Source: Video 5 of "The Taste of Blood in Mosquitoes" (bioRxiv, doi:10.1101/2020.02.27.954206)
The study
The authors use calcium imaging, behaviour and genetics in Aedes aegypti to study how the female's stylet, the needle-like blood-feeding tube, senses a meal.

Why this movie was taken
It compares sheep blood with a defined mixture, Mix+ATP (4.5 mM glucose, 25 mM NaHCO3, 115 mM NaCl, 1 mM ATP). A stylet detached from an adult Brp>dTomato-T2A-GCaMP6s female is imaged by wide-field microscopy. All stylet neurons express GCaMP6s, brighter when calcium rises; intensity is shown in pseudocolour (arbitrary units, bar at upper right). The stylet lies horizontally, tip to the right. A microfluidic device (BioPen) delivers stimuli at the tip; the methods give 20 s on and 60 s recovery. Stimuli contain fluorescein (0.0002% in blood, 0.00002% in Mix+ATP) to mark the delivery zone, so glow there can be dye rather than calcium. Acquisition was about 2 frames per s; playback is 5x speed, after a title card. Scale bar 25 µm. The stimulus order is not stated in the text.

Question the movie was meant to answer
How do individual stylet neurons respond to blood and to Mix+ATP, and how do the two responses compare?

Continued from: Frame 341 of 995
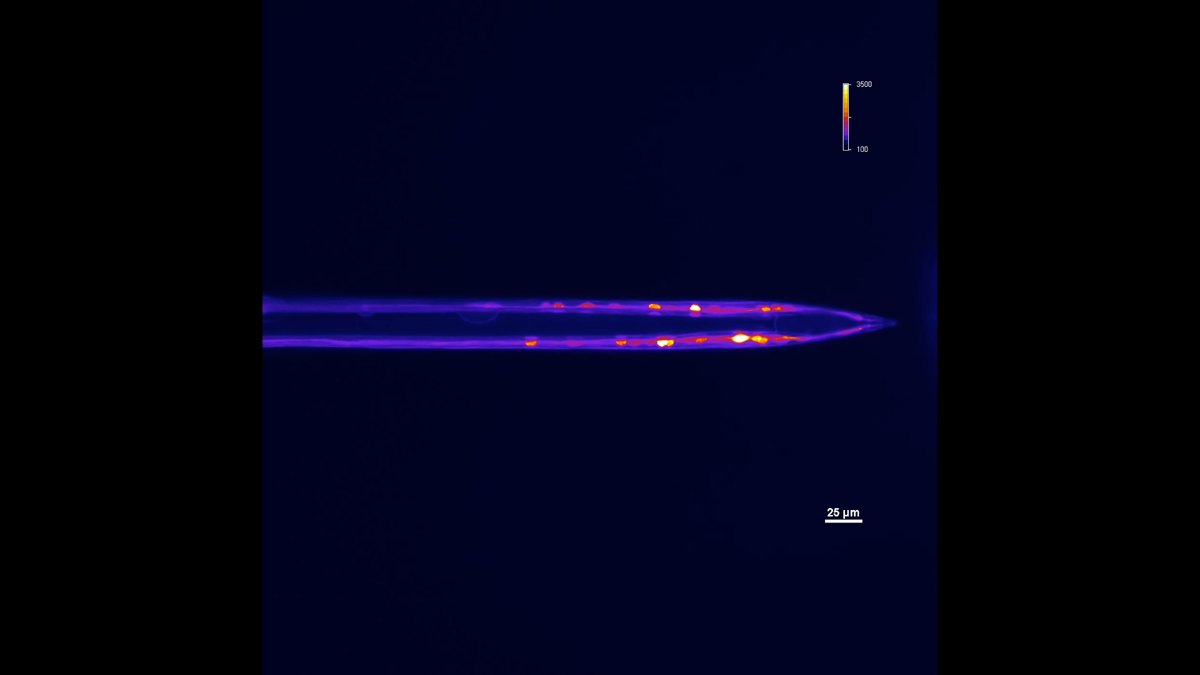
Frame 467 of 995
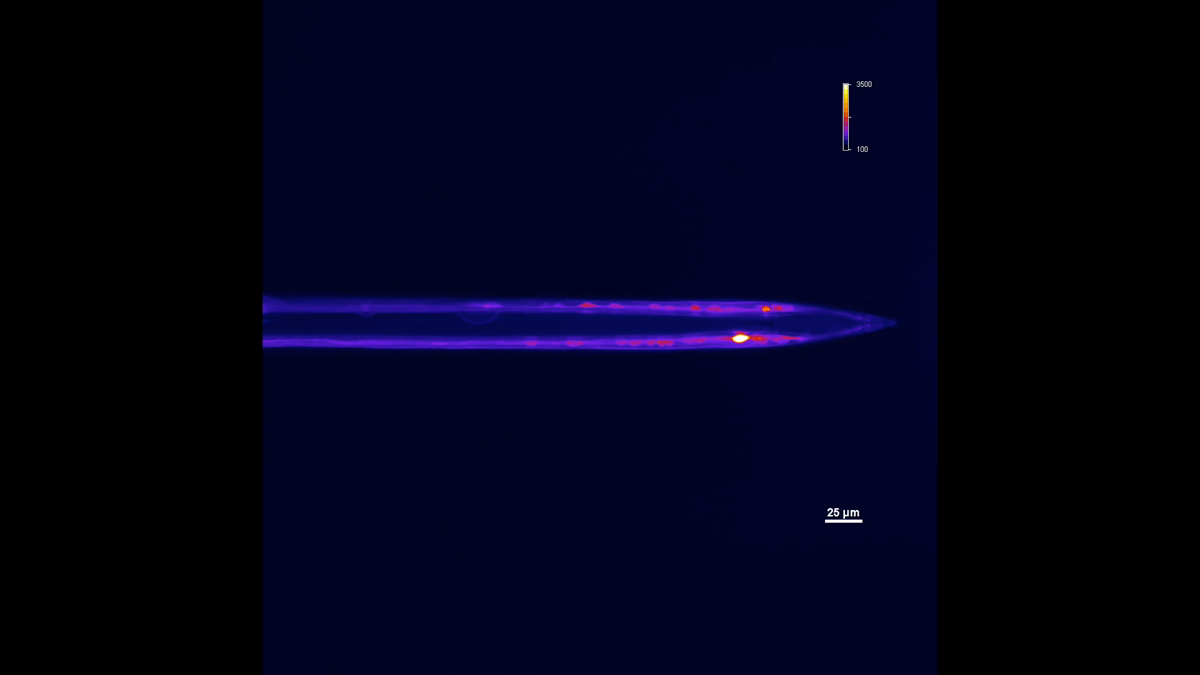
The blood-responsive neurons recover once the stimulus is gone. Over roughly 25 s, strong responders in both rows lose most of their excess signal in the first 10 s, then settle slowly toward baseline, as expected when calcium entry falls and pumps and exchangers clear the remainder. Several seconds of decay is probably too slow for GCaMP6s unbinding alone, so slow clearance or blood lingering at the receptors may contribute. The first responder's rebound ends within about a second, and it then decays with the others.

Recovery is uneven. The cell just ahead of the saturated soma sheds its excess within about 4-5 s and then undershoots, settling about 13% below its pre-blood level. The slowest is the furthest soma of the saturated row, about 245 µm back, which still holds about 40% of its excess near 10 s, when the brightest cells hold about a quarter. It was not the brightest, so slower clearance in that cell is likelier than a larger calcium load. The strands toward the tip dim alongside the somata after the dye has gone, strengthening their reading as active dendrites.

The pair near the tip and other non-responders change far less, so bleaching cannot explain the selective fall. Near-baseline calcium should allow a fairer test of Mix+ATP, although desensitisation remains possible.

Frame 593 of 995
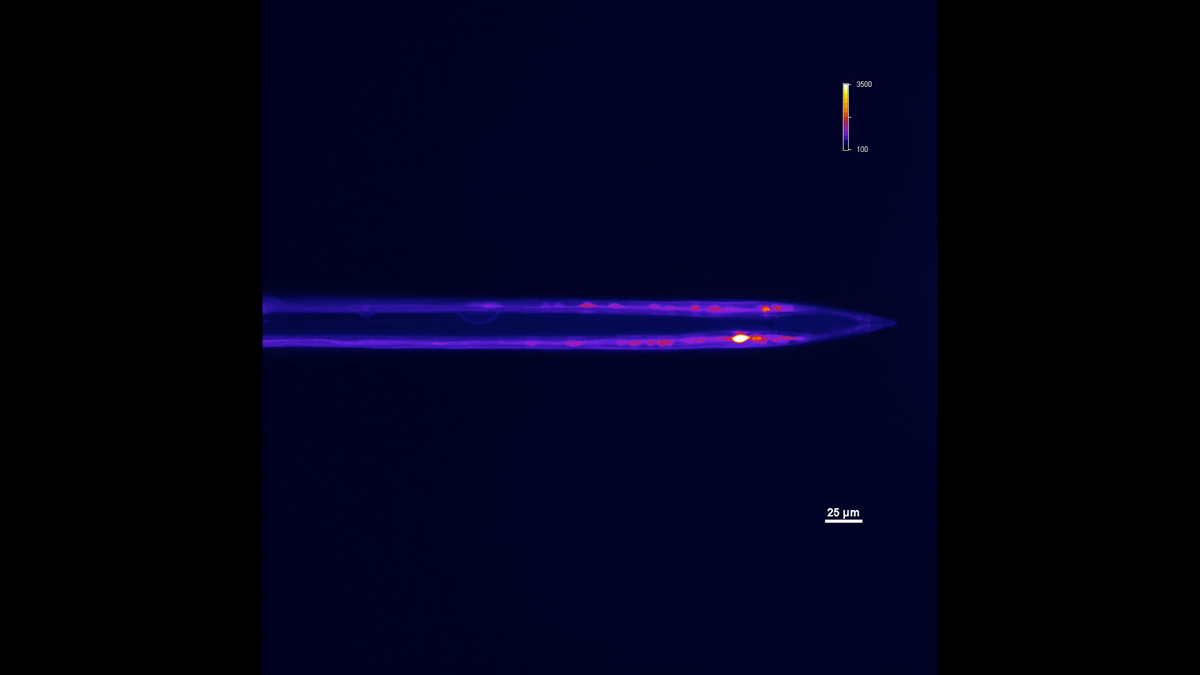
The stylet's neurons have settled into a steady resting state before the next stimulus. Over roughly another 25 s, with no dye at the tip, the strong blood responders in both rows stay dim and nearly flat. Most of their calcium had therefore been cleared by the previous frame, and pumps and exchangers are now probably just balancing the resting leak. No cell shows a second burst, so these neurons do not keep signalling strongly once blood is gone.

The exception is the cell just ahead of the saturated soma, which climbs by about a tenth while its neighbours hold. It undershot its resting level after blood, so it is probably refilling toward that level, perhaps as a raised extrusion rate or an afterhyperpolarisation wears off. The soma touching it does not share the climb, which makes a focus shift unlikely; weak spontaneous activity remains possible. Its response to Mix+ATP should be judged from this raised level. The other responders now offer a stable baseline, though that does not prove their receptors have resensitised.

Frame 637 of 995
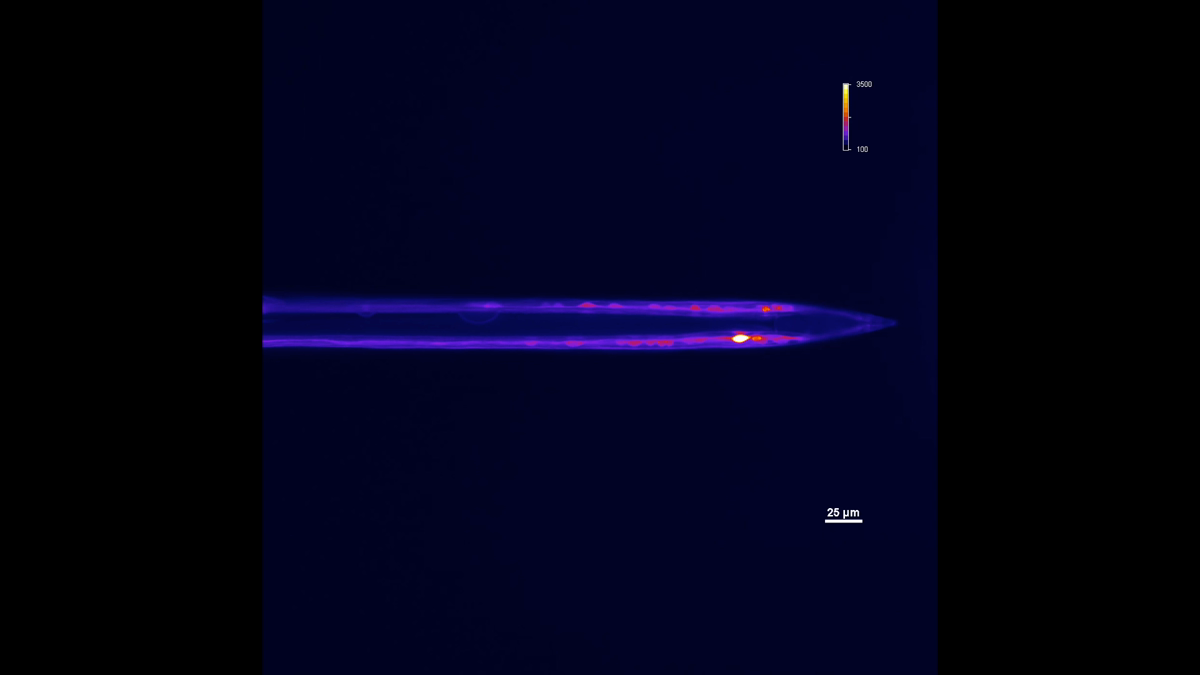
The stylet's neurons hold at rest for roughly another 9 s, with almost no change: the strong blood responders in both rows stay dim and flat, and the fluid at the tip remains free of dye. Resting calcium entry and extrusion are probably in balance in these cells, and no neuron shows a spontaneous transient that could be mistaken for a later response.

The cell just ahead of the saturated soma creeps up only another 2% or so and is now back at its level from just before blood. Levelling off there fits a cell returning to its own resting calcium better than one building toward a new burst.

About 60 s have now passed since blood was withdrawn, matching the planned recovery, so Mix+ATP is probably due. Because the baseline is flat, even a modest rise in individual cells should be readable, except in the saturated soma.

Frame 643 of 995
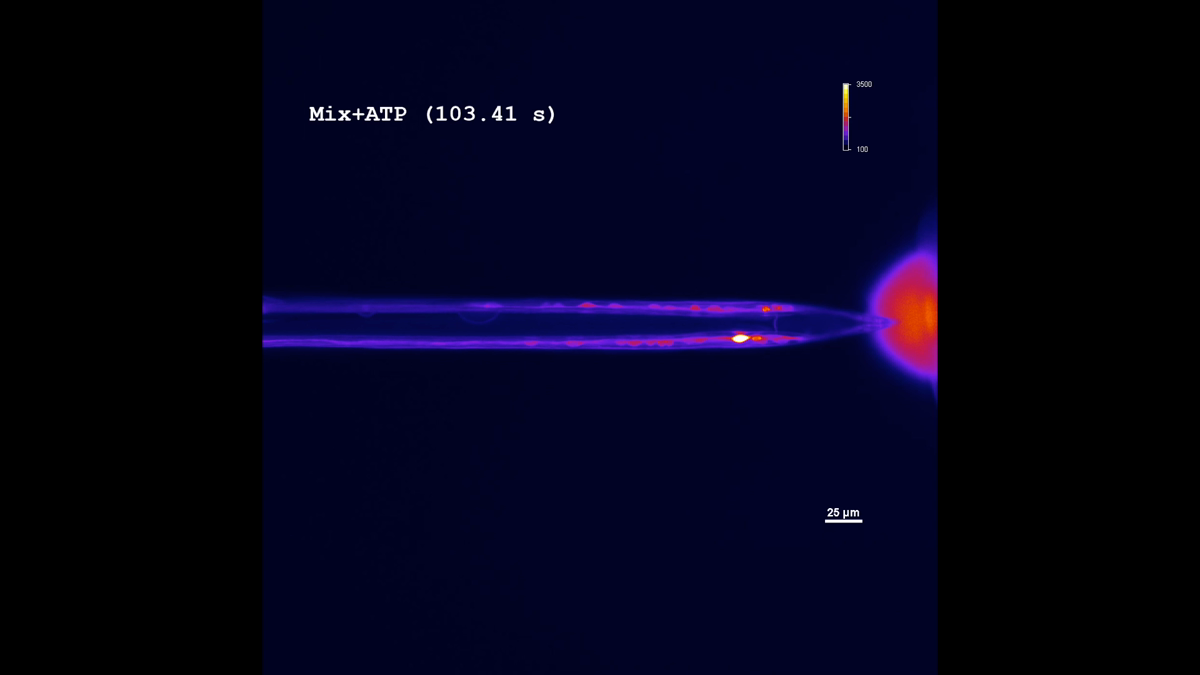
Mix+ATP has just reached the stylet tip, and its neurons are only beginning to answer. The fluorescein plume engulfs the outermost tip within about a second. In the saturated soma's row, the three somata that led the response to blood, about 25 µm behind the saturated cell and about 185 and 245 µm from the tip, lift by 5-8%, while the other responders and the pair near the tip stay within a few percent of rest. That lag is expected if receptors in the tip sensilla must open, depolarise the cells and admit enough calcium for GCaMP6s to report it from somata far behind; the same early cells leading twice suggests faster or more sensitive transduction in them.

The thin curved line that sharpens across the central channel, just ahead of the saturated soma, is probably not a neuron switching on. It was faintly present before and brightens with no soma, so dye light scattered by a fluid boundary in the food canal is likelier.

The label reads 103.41 s, and the 79.77 s gap from the blood label matches 20 s of stimulus plus 60 s of recovery, which supports reading both as onset times.

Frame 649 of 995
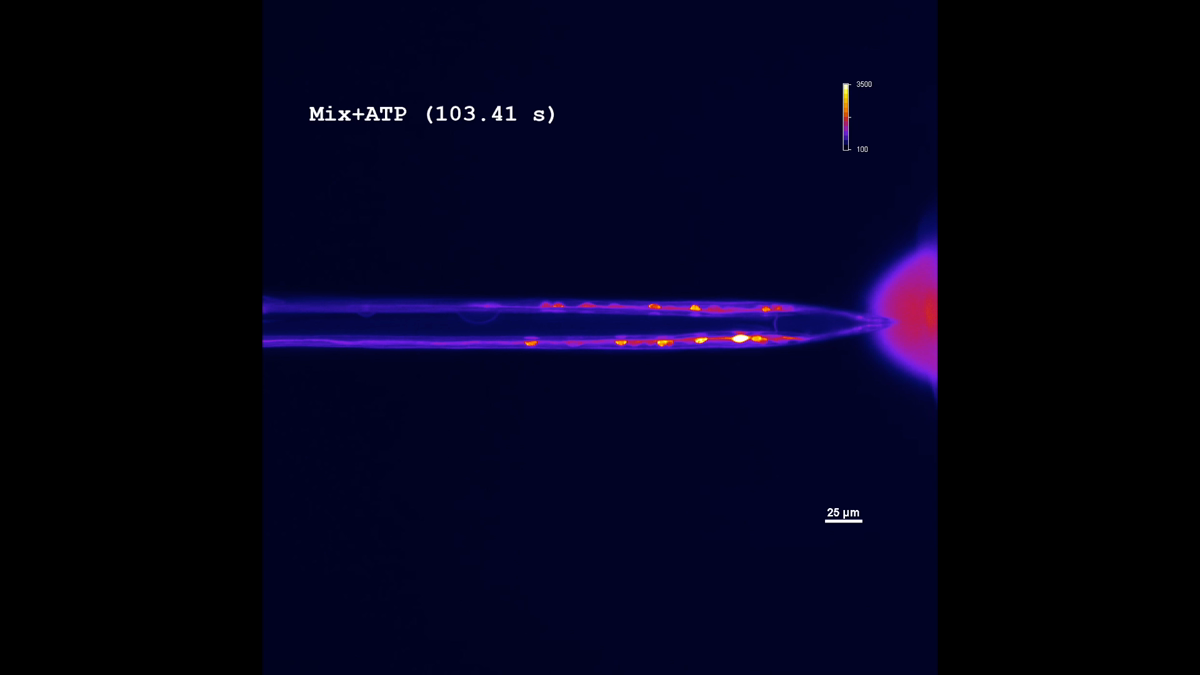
The stylet neurons now answer Mix+ATP, and the responders appear largely the same as for blood. Within about 1-1.5 s, several dim somata in both rows, about 130 to 250 µm behind the tip, brighten almost in step and keep climbing. The cell just ahead of the saturated soma also rises above its drifted baseline. Interspersed neighbours and the opposite pair near the tip change far less, so the response is selective. The plume stays at the tip and its core dims while the somata rise, ruling out dye.

Near-simultaneous onset across both rows suggests parallel receptor activation at the tip rather than calcium spreading from cell to cell. Blood cells and proteins are therefore not needed to excite these neurons, which evidently recovered enough to respond; ATP's separate role remains untested.

One of the strongest risers is the soma about 25 µm behind the saturated cell, the same position as the first responder to blood. It has already more than doubled, well past the 70% it reached at its peak in blood, so this cell may prefer Mix+ATP or be restrained by something in blood.

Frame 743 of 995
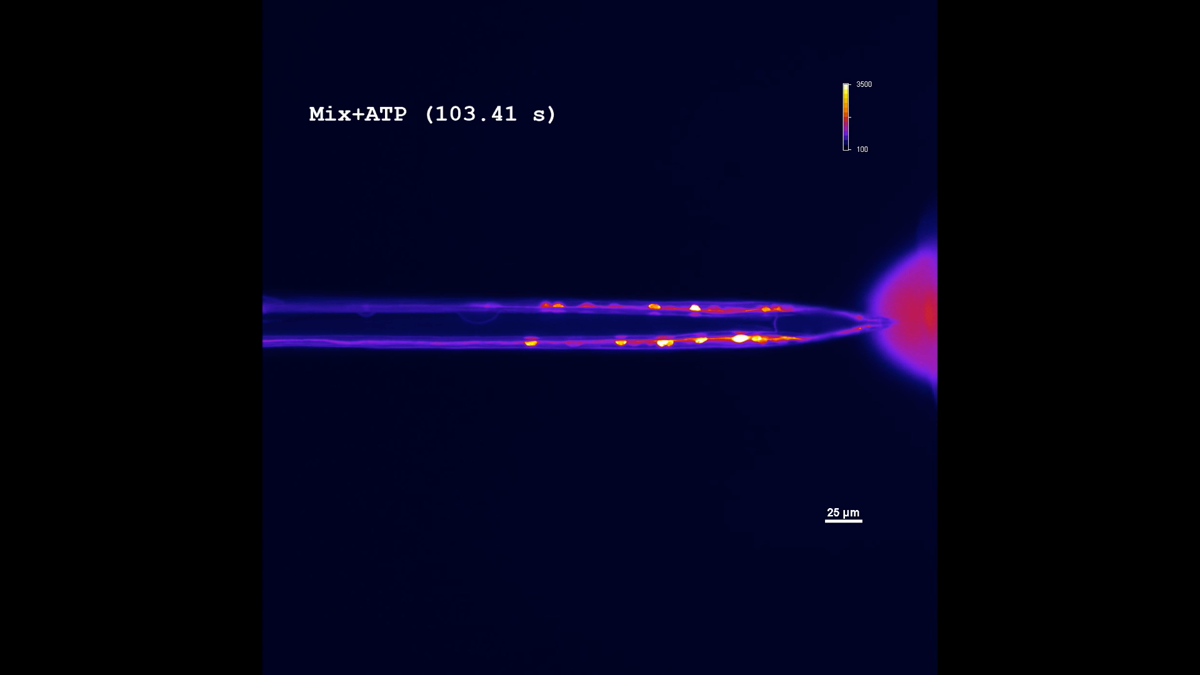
Mix+ATP drives a sustained response in essentially the same subset of neurons that blood recruited. Calcium climbs fast: within about 3 s the strongest responder in each row reaches the top of the scale, and most responders then hold for the rest of this roughly 18 s interval. Several ease late on by about 5-15% of their rise, and the cell ahead of the saturated soma by somewhat more, suggesting mild adaptation or bleaching but nothing resembling shutdown. Continued receptor current probably keeps calcium entry balanced against extrusion.

The strands toward the tip brighten more gradually than the somata, with bright spots just behind it, while the plume stays steady. This again fits calcium in active dendrites, though dye seeping into the tip could add to it. The opposite pair near the tip reaches only about a fifth above rest, so selectivity persists throughout delivery.

Glucose, bicarbonate, salt and ATP together thus reproduce which cells blood recruits, but not its time course in every cell. The soma 25 µm behind the saturated one rises at least 150% and holds, where blood lifted it about 70% and then let it sag by half. The soma about 185 µm back also sags far less than in blood, and one in the opposite row about 235 µm back, which blood raised only briefly, now doubles. Strength cannot be compared in the cells that saturate the display.

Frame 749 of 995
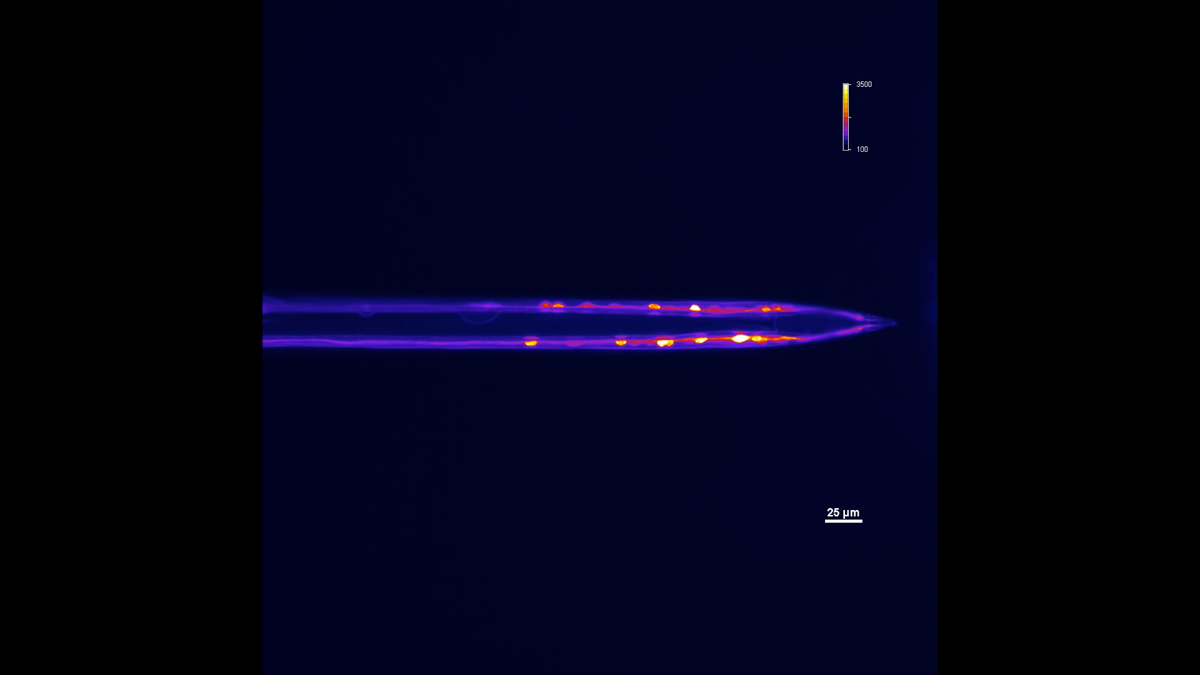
The neurons that responded to Mix+ATP stay calcium-loaded although their stimulus has just been removed. The fluorescein plume clears from the tip within about a second, leaving only a trace in the fluid beyond, while the strong responders in both rows keep essentially their stimulated brightness. Calcium clearance and GCaMP6s unbinding both lag behind the fluid change. Blood's early persistence looked the same, so this brief lag needs no clinging blood cells or proteins, although ATP or other solutes could linger in the sensilla. The slower decay still to come will be the better comparison.

The bright spots just behind the tip survive the loss of surrounding dye, so the external plume was not their main source; calcium in active dendrites is the likelier explanation, though a little trapped dye remains possible. The curved line across the central channel instead fades with the plume while the somata hold, strengthening its reading as dye-light scatter rather than a neuron.

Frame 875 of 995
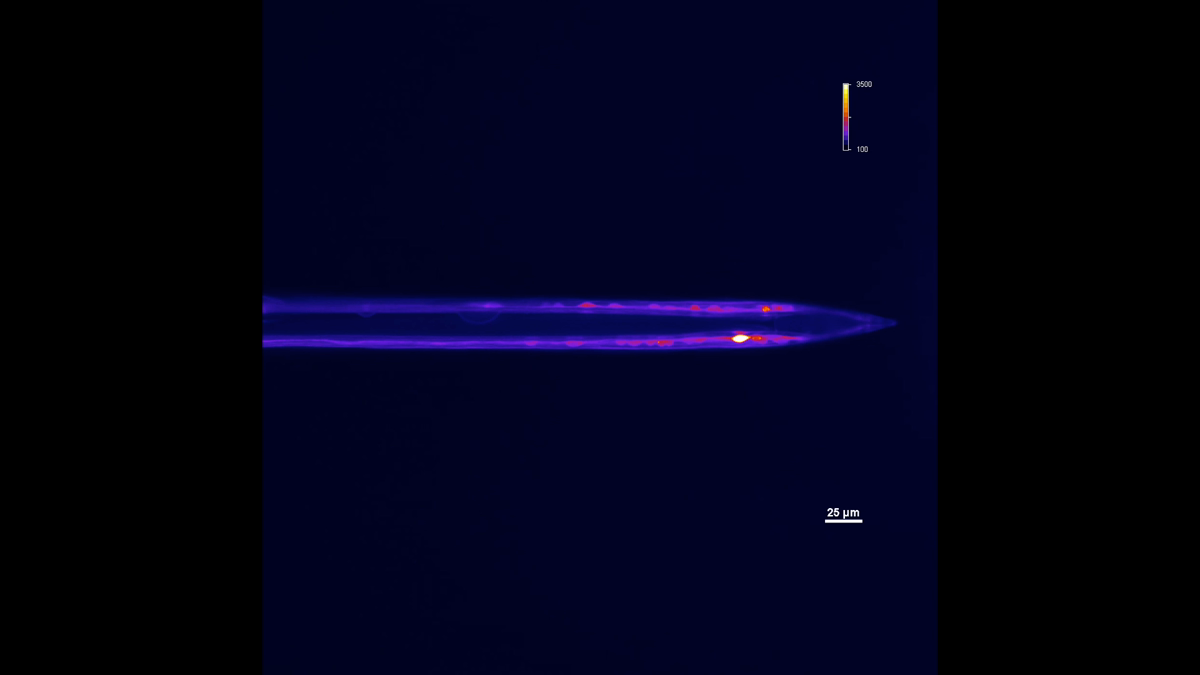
The neurons that answered Mix+ATP switch off and clear their calcium, much as they did after blood. Over roughly 25 s, the strong responders in both rows lose about a third to a half of their excess signal in the first 4 s and roughly three quarters to nine tenths by 12 s, then ease toward rest. Calcium entry has probably fallen sharply, leaving pumps and exchangers to remove the remainder. The two furthest responders of the saturated soma's row, about 185 and 245 µm back, are again the slowest, which suggests that slower clearance belongs to those cells rather than to the stimulus. The cell just ahead of the saturated soma is again the quickest and again ends below its pre-stimulus level, by about 6%.

The similar decay after a mixture without cells or proteins weakens my earlier idea that clinging blood components prolonged the response. Slow intrinsic clearance is likelier, although small solutes such as ATP could linger in the sensilla after either stimulus.

The strands and bright spots near the tip fade with the somata, well after the external dye cleared, again favouring dendritic calcium. Non-responding somata between the responders change little by comparison, so bleaching cannot explain this selective fall.

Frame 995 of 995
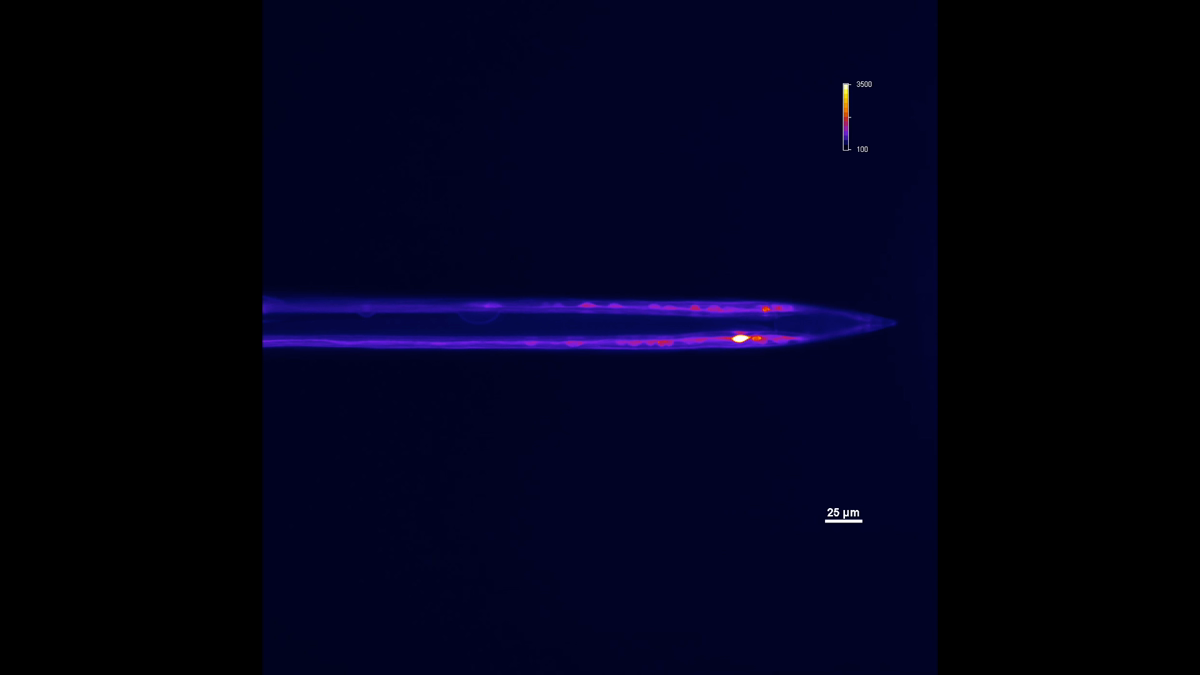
The stylet's neurons are back at rest, and their calcium stays low for the last 20-25 s or so. The strong responders in both rows remain dim and almost flat, with no second burst, so their activity depends on the stimulus and, as after blood, does not outlast it for long.

The cell just ahead of the saturated soma is again the exception, climbing gradually from its post-stimulus low while its neighbours hold. Having done this after both stimuli, it probably undershoots and then refills to its own resting calcium, perhaps because extrusion or a hyperpolarising current outlasts its response. This makes an incidental focus shift less likely. The brighter soma of the opposite pair dims slightly instead, perhaps through bleaching.

In this stylet, then, blood and Mix+ATP reversibly recruit largely the same neurons, supporting the authors' claim. Display saturation and the single stimulus order prevent a firm comparison of strength, and ingredients were not tested singly.

